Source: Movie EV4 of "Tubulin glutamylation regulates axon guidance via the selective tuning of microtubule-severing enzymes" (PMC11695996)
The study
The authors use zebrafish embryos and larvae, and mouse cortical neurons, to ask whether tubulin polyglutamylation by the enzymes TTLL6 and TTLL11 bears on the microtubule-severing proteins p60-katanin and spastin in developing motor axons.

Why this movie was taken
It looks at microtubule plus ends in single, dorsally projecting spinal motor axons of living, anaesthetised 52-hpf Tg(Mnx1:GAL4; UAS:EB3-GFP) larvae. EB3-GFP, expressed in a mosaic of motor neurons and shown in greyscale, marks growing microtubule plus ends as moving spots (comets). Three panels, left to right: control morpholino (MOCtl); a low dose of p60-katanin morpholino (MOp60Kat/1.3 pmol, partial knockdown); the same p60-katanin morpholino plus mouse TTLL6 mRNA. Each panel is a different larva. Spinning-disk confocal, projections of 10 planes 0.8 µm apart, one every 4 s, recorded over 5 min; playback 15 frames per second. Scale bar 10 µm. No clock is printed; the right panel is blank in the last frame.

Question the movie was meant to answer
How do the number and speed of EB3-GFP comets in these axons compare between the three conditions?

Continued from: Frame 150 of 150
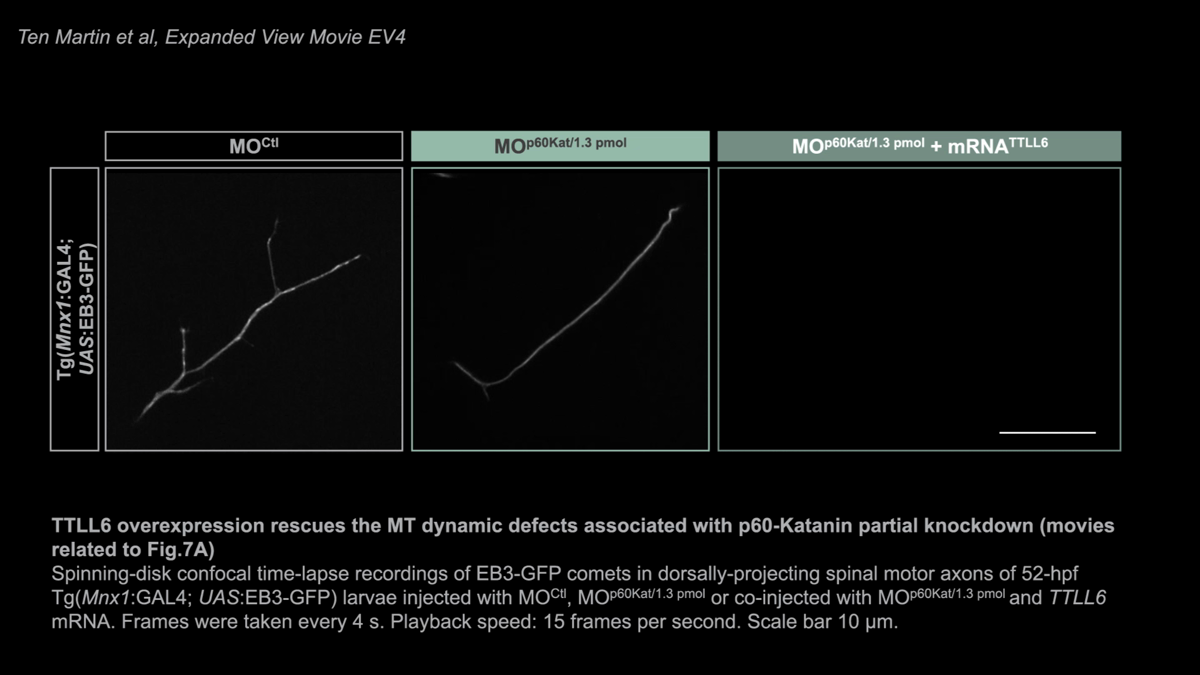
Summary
Growing microtubules extend a motor axon's tracks and scaffold, and EB3-GFP marks their plus ends only while tubulin is being added. Katanin cuts microtubules; in other systems the pieces can seed new growing ends, and polyglutamylation tunes severing.

The recording holds about 75 time points, two video frames each. In all three axons, over 90% of comet movement ran toward the distal tips, so the microtubules point plus end outward in each. The control and TTLL6 axons carried dense trains of comets along shafts and branches. The knockdown axon carried a few slow ones, some reaching its distal end. Comets entered side branches and fine twigs one after another, lighting each process while they ran and leaving it dim when they stopped. This explains most of the apparent gains and losses of reach, including about 1 µm at the end of the TTLL6 axon's bent branch. None of the branches clearly lengthened. The knockdown axon's distal end kinked between about 4:00 and 4:35. Severing and polyglutamylation themselves were not visible.

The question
The movie answers this for one axon per condition. Along the main paths, about 14 comets per 10 µm could be followed over 5 min in the control (41 along 29 µm), about 3 in the knockdown (9 along 32 µm) and about 14 with TTLL6 (64 along 47 µm). Typical speeds were 0.045 to 0.055 µm per second in the control, 0.035 to 0.045 in the knockdown and 0.04 to 0.05 with TTLL6 (slower, about 0.03, in its thin bent branch). Comet number therefore falls about fourfold after partial katanin loss and is back at the control level with TTLL6. Speed falls modestly and recovers at most partly. This fits the printed claim of rescue, more clearly for number than for speed.

Three limits remain. Faint comets can be missed on the evenly filled knockdown shaft, so its count is a minimum. Crowded comets in the other two axons merge, which breaks tracks and blurs counts. The scale bar is drawn only in the last panel and is assumed to hold for all three. With one larva each and no TTLL6-only axon, the movie illustrates rescue but cannot establish it. TTLL6 might also act without katanin: in human cells, TTLL6 alone alters EB3 comet behaviour (PMC12952574).

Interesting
1. Fine side processes stayed almost invisible until a comet entered, then dimmed again. The control's mid-shaft process was re-entered after more than a minute of near darkness. I am sure of the comets, less sure that the membrane persisted throughout. A membrane marker imaged with EB3 would show whether twigs survive between microtubule visits.

2. A compact spot stayed at the tip of the control axon's lower side branch from the start, although comets are brief. Comets arrived there repeatedly, it brightened when several came together, and one seemed to pass on into a finer process. Repeated arrivals probably maintain it, perhaps with a static EB3 pool. Photobleaching the spot would show whether new comets refill it.

3. A few comets ran backward, for example in the TTLL6 axon's small forked process at about 4:00 to 4:30 and briefly in the control's lower branch. In wild-type zebrafish sensory axons, 4 to 6% do so (PMC5397401). They could start from pieces with reversed polarity. Counting backward comets with and without katanin would test whether severing produces them.

4. The knockdown axon's end kinked while its tip stayed in place and the nearest followed comet was a few microns behind. Compression, actin or an obstacle could cause this; the mechanism is a guess. Imaging actin and microtubules together, with local actin inhibition, would test it.

